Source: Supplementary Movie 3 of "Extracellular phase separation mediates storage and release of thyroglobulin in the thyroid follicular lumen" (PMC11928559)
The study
The authors use purified human thyroglobulin (Tg), the thyroid hormone precursor protein stored outside cells in the thyroid follicle lumen. They mix it with salt and a crowding agent in a test tube and study the assemblies (condensates) that form. No cells are present in this movie.

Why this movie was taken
It is the aged-sample half of a dilution test; a companion movie shows freshly formed condensates. Tg (10 µM) was mixed with 250 mM KI and 4% w/v PEG 20k in 50 mM HEPES, pH 7.5 (10 µL), and left for 1 h at room temperature in a sealed imaging chamber with a glass bottom. Then 10 µL buffer was added (defined as 0 s), halving all concentrations. Green is Alexa Fluor 488 attached to Tg, so brighter means more labelled Tg; confocal fluorescence, single panel. Scale bar 100 µm. No clock is printed; the frame interval, and whether the first frame precedes buffer addition, are not stated. Frames appear to be stored roughly in duplicate.

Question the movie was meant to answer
How do 1-h-aged Tg condensates respond, if at all, when the surrounding solution is diluted two-fold, and over what time?

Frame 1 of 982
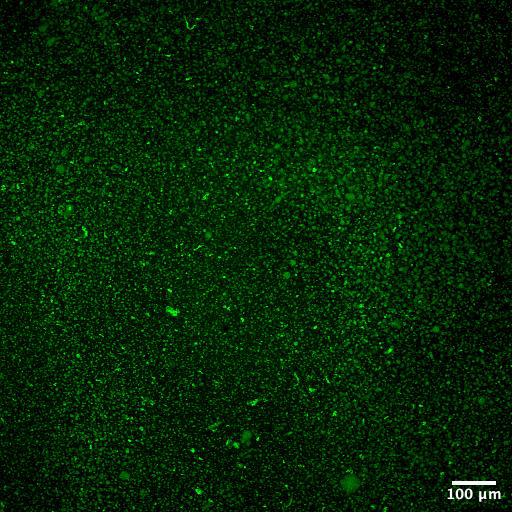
Thyroglobulin, a very large secreted glycoprotein (a dimer of about 660 kDa), is packed at high concentration in the thyroid follicle lumen, where it serves as the scaffold for hormone synthesis and as an iodine store. Here the purified protein has no cells, enzymes or membranes around it. KI probably weakens charge repulsion between Tg molecules, and PEG crowds them together, so Tg separates into protein-rich condensates surrounded by dilute solution.

After 1 h, labelled Tg is concentrated in a dense population of assemblies, mostly specks a few micrometres across. There are also scattered larger, rounded, dimmer bodies, the biggest about 40 µm wide, and bright irregular clumps and short strands. So many small, separate assemblies suggest that fusion has been limited, and the irregular ones suggest slow relaxation or sticking, but a single frame cannot establish their material state. The dimmer upper corner may reflect uneven focus or settling.

Halving Tg, salt and PEG together tests reversibility. Condensates held by weak, exchanging contacts should shrink as Tg returns to solution; those whose contacts strengthened with age should persist. Assemblies are plainly present now, but whether buffer has already arrived is unknown, so this frame is only a provisional baseline.

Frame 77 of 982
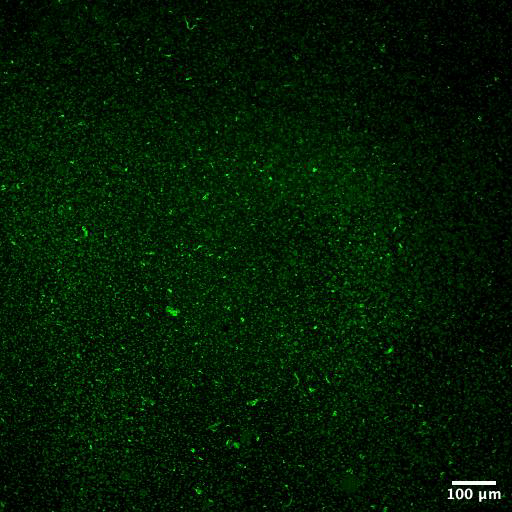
Part of the aged Tg is going back into solution while another part resists, so the sample now behaves as two populations. The fine condensates dim progressively from the earliest frames, losing about half their contrast toward the upper right and about a third elsewhere, which suggests the buffer was already acting at or soon after frame 1. The larger rounded bodies fade too: the 40 µm one keeps its width but only about a quarter of its signal above the surroundings. Its middle fades at least as much as its margin, so it loses Tg throughout rather than shrinking from the edge, as expected if weak contacts loosen once salt and PEG drop.

The irregular clumps and strands keep their position, shape and about nine-tenths of their brightness, on the dimmed side as well. This argues against bleaching or focus loss as the whole explanation, though either could contribute. Their Tg is probably held by stronger contacts, whether formed during assembly or during ageing, and they may be stuck to the glass. Many specks remain, so dissolution is incomplete.

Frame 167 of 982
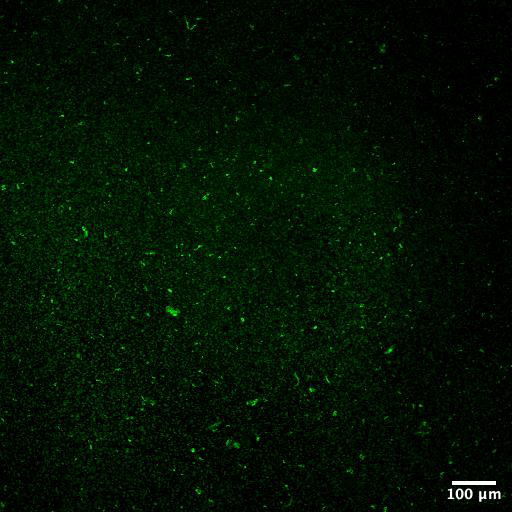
The fine condensates keep losing Tg, steadily rather than in a burst, while the resistant clumps hold on. Specks dim gradually where they lie, with no obvious fusion or bulk movement, which fits molecules leaving each condensate for the diluted solution. The last haze of the 40 µm body has now gone, while clumps close to it stay sharp, so its Tg was probably still held by exchangeable contacts despite the hour of ageing.

Loss is uneven: fine specks on the right keep only about a quarter of their starting contrast, against about half on the left. Incomplete mixing of the added buffer could give such a local difference; uneven focus could exaggerate it, although clumps on the right fade no faster than elsewhere. Released Tg does not brighten the space between specks, which darkens instead. In the companion movie of fresh condensates the solution brightens as droplets dissolve, so here release may be slow enough for Tg to spread away from the thin optical section, or part of the fade may be bleaching.

Most clumps and strands keep their shape and position, with slight dimming. Their persistence supports a stronger-bonded fraction, but does not show whether ageing produced it.

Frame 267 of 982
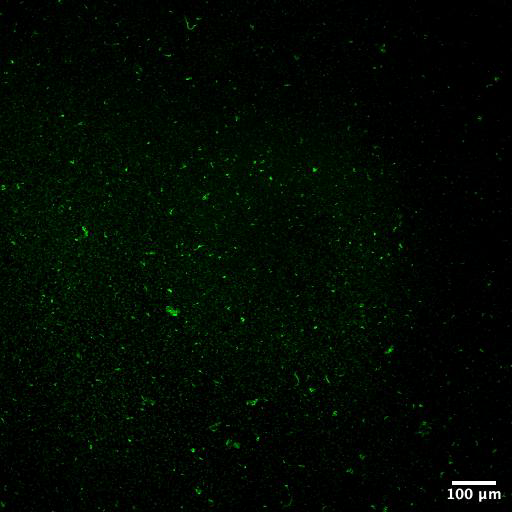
The aged Tg is still separating into a soluble fraction and a resistant one, with no sign yet of a plateau. The fine condensates continue to fade where they lie, and the total signal nearly halves over this interval. Almost all fine specks are now gone from the right side, and they are thinning across the top and centre; the densest remainder lies to the left and lower centre. The signal between specks also falls. This is not in itself evidence of release, because dissolved Tg stays in the sealed chamber; spreading away from the focal plane, bleaching or the display threshold could each lower it.

The curved edge of the cleared zone hardly advances while both sides dim. This weakens my suggestion of incomplete mixing, at least as a sweeping dilution front. Unequal bleaching or illumination alone fits poorly too, because resistant remnants on the two sides fade alike while the fine specks do not; a fixed difference in condensate density, height above the glass or local dilution would fit better.

The clumps and curved strands keep their outlines and positions, neither rounding up nor fusing. They therefore behave more like gel or solid aggregates than liquid droplets, probably anchored to the glass.

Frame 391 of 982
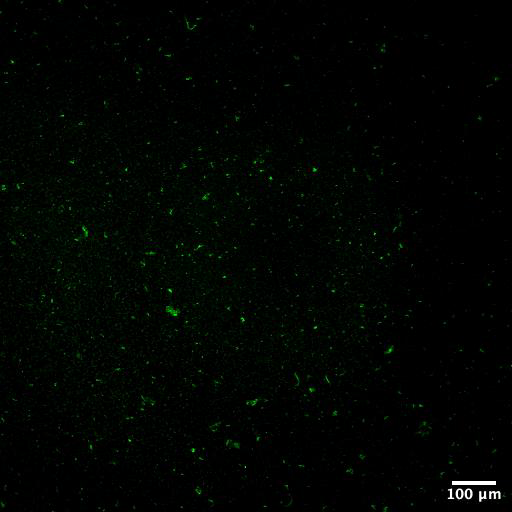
The exchangeable Tg is now mostly depleted, leaving the resistant fraction increasingly dominant. The fine condensates and the diffuse signal between them fade gradually through the left and centre, their last stronghold, leaving a sparse, weak remnant there; the whole field now shows about a tenth of its starting signal. With salt and PEG halved, the dilute phase can probably hold more Tg, so weakly bound molecules keep leaving. The gradual loss suggests that slow release from aged contacts, or slow transport of this large protein away from the glass, limits the rate. The remaining fine pattern on the left still matches the one at the start, so most specks there are dimming in place rather than drifting away.

The larger clumps, curved strands and many of the brighter small specks stay in place with their outlines intact, so resistance is not simply a matter of size. Most of them nevertheless dim by about a tenth to a fifth over this interval, the brightest least, which could be slow Tg loss or modest bleaching.

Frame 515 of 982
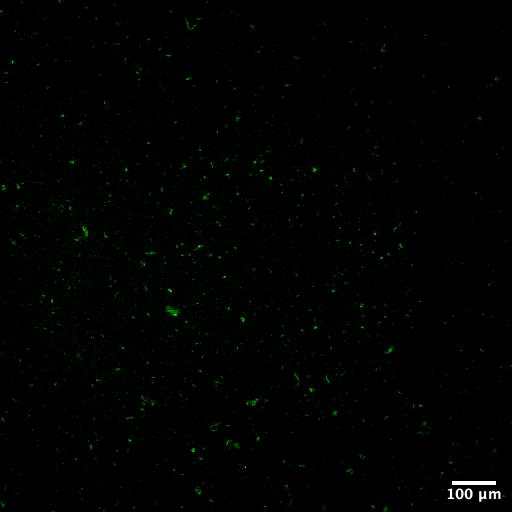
The readily released Tg is close to exhausted, and the assemblies still visible are mostly the dilution-resistant fraction. The faint speckled signal on the left and in the centre declines smoothly to almost nothing, roughly halving the total once more, while the clumps, curved strands and many small bright specks between them keep their positions and outlines. Resistant does not mean unchanged: most remnants lose a further 10 to 20% of their brightness, so no plateau has been reached. None rounds up, merges or breaks apart, which again fits arrested, gel-like or solid material whose contacts let go very slowly, if at all, at half the salt and PEG.

The contrast between fading fine condensates and persistent neighbours remains the strongest evidence for two populations, although dim objects reach the display threshold sooner. The remnants' own fade is weaker evidence, because slow Tg loss, bleaching or slight defocus would all produce it.

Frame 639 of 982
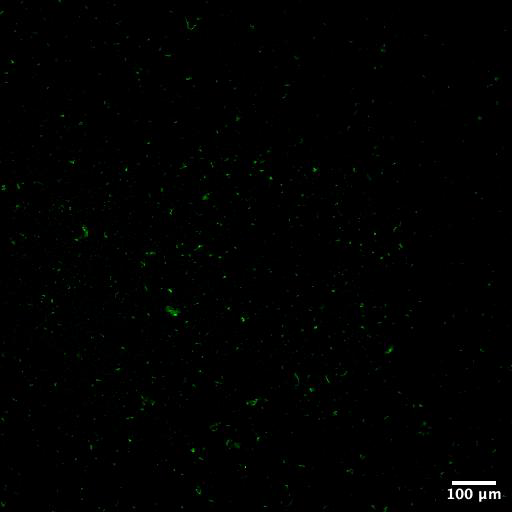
The resistant Tg is now nearly all that remains, and it keeps its arrangement while fading slowly. The last faint speckle on the left thins out and some of the weaker specks drop out, so the total falls by more than a third, with no burst of loss. The large central clump, the branched one to its left and the curved strands keep their positions and outlines, but a typical remnant dims by about 15%. The loss is slowing without having stopped, and this residual fade could be either trickling Tg loss or bleaching.

Even a true plateau would not prove hardening, because a diluted solution still above its saturation concentration would also keep some condensates. Liquid remnants, however, should tend to round up, and small ones could feed larger ones. Here irregular shapes persist and small specks survive beside big clumps without the clumps growing. Tg in these remnants is therefore probably kinetically trapped by strong contacts, though attachment to the glass could help preserve their shapes.

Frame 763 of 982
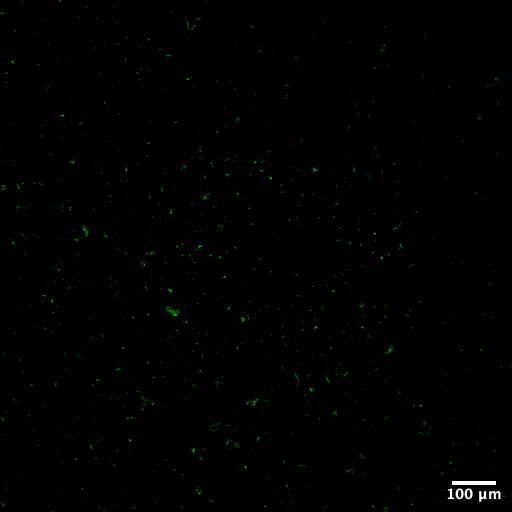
The resistant Tg keeps its arrangement and goes on fading slowly. The clumps, curved strands and most small specks keep their positions and outlines; some of the weakest specks, mostly on the left, sink below detection, and a typical remnant dims by a little over a tenth. This fade is shared by small and large remnants, the small ones fading only somewhat faster, so modest bleaching or slow focus drift explains it at least as well as continuing release, which should deplete the smallest specks first. The selective loss seen early remains the better evidence for dissolution.

What locks this Tg in place is not visible. In the thyroid, stored Tg globules are covalently cross-linked by disulfides, which can form in a self-assisted way through CXXC motifs within Tg (PMC2759951). No enzyme or reducing agent is listed here, so such disulfides could form during the hour of ageing as well as dense non-covalent contacts; a reducing agent could tell them apart.

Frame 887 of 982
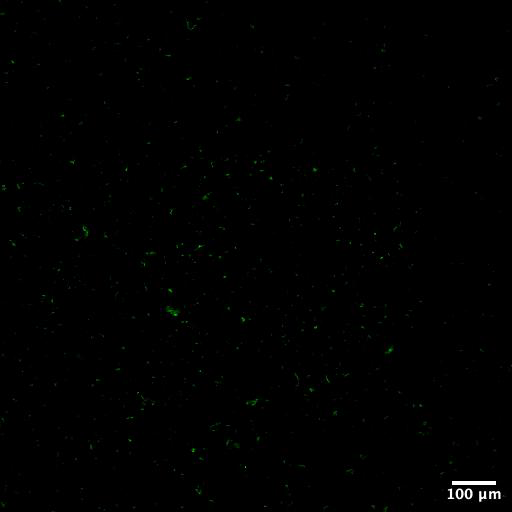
The resistant Tg stays assembled, fading a little more slowly than before. The central clump, the branched one to its left and the curved strands keep their places and outlines, while a typical remnant dims by about a tenth and some of the weakest specks slip below detection. The fade is gradual and shared across sizes, so it still cannot separate a trickle of Tg loss from bleaching or focus drift.

The movie's answer is therefore mixed: much of the assembled Tg signal disappeared early and gradually, and a minority outlasts the two-fold dilution, although very slow dissolution could hide within its fade. The surviving clumps and strands were already irregular in the first frame, so their arrested state arose during assembly or the hour of ageing rather than through dilution. In the companion movie of fresh condensates, rounded droplets up to about 80 µm wide hollow into rims and vanish while the solution around them first brightens, yet some bright specks and streaks also remain at the end. Fresh Tg thus dissolves more visibly, but a few resistant assemblies may not need an hour of ageing.

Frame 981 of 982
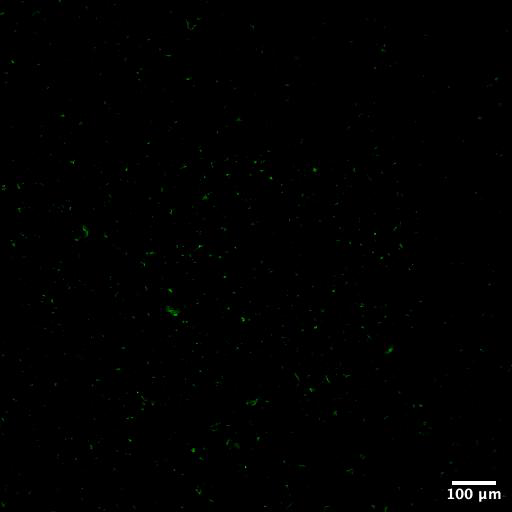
The resistant Tg ends the movie still assembled, with no visible event in this last interval. The central clump, the branched clump to its left and the curved strands keep their positions and outlines. The remnants dim by only about 5 to 8%, and a few of the weakest specks drop towards the noise. The fade is therefore levelling off rather than finished, and its duration cannot be given because the frame interval is unknown. Even so, these remnants now show less than half of their brightness at the start, so very slow Tg loss or bleaching has accumulated over the movie.

A useful control would be to mix Tg directly at the diluted composition (5 µM Tg, 125 mM KI, 2% PEG). If no condensates formed there, these survivors would be kinetically trapped. In the thyroid, extracellular cathepsins begin to solubilise covalently cross-linked stored Tg (PMC2759951, PMC5870035), so dilution alone may not be enough to mobilise Tg held this firmly.

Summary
Purified thyroglobulin (Tg), crowded by PEG with KI present, forms protein-rich assemblies; two-fold dilution tests which of them can let their Tg go. The frame interval is unknown, so times are frame numbers. At frame 1 the aged sample holds dense fine condensates, scattered larger rounded bodies up to about 40 µm wide, and bright irregular clumps and strands. By frame 77 the fine condensates have lost a third to a half of their contrast, and by frame 167 the 40 µm body is gone, probably because weak, exchangeable contacts loosened; the clumps and strands still keep most of their brightness. Fine condensates keep fading in place until about frame 515, when the readily lost signal is nearly exhausted. Clumps, strands and many small specks remain to frame 981 in the same places with similar outlines. They fade ever more slowly without stopping, ending at less than half of their starting brightness. They neither round up nor visibly fuse, as expected of gel-like or solid material. Their Tg is probably trapped by stronger contacts, though attachment to glass could also hold their shapes.

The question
The movie answers partly. Aged Tg condensates respond to two-fold dilution in a mixed way: most assembled signal fades gradually, while a minority persists. Frames 1 to 167 show the main selective loss, about half of the total signal; frames 167 to 515 its slower completion, to about a twentieth; and frames 515 to 981 a slowing fade of the remnants, not a true plateau. Early fading beside persistent clumps supports dissolution, but bleaching, focus drift and the display threshold prevent measuring the dissolved fraction, and the solution never visibly brightens with released Tg. In the fresh-condensate companion it does brighten, as droplets up to about 80 µm wide hollow out and vanish. Some bright specks and streaks remain there too, so ageing may enlarge a resistant fraction that already exists; the two fields differ too much to compare amounts. Without a frame interval or a certain pre-dilution frame, the time course cannot be put in seconds.

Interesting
1. Resistance does not simply follow size: the 40 µm rounded body vanishes by frame 167, and a smaller rounded body fades with it, while many micrometre-scale specks last to frame 981. The large body fades at nearly constant width, most in its middle, which resembles the hollowing of fresh droplets, so both may release Tg from their interiors while a boundary persists. Confidence is moderate: neighbouring clumps stay sharp, which makes focus loss unlikely, but the aged body shows at most a faint rim. Z-stacks with FRAP on each class before dilution would test this.

2. Survivors include curved and branched strands already present at frame 1. They could be chains of condensates that stuck without fusing, fibrous aggregates, or Tg adsorbed to scratches or contaminants; similar streaks in the fresh sample favour an origin that does not need ageing. Confidence in their persistence is high, in their origin low. Passivated glass, electron microscopy and an amyloid dye would help.

3. The central clump grows patchier throughout the movie, with one part fading more than another. Soluble Tg may be leaching from a resistant scaffold. Confidence is low, since dimming, loss of overlying fine condensates and compression could add to this texture. High-resolution imaging with a second, photostable label, low-exposure controls and a reducing agent would test the idea and the contribution of disulfides, which Tg can form without an added enzyme (PMC2759951).

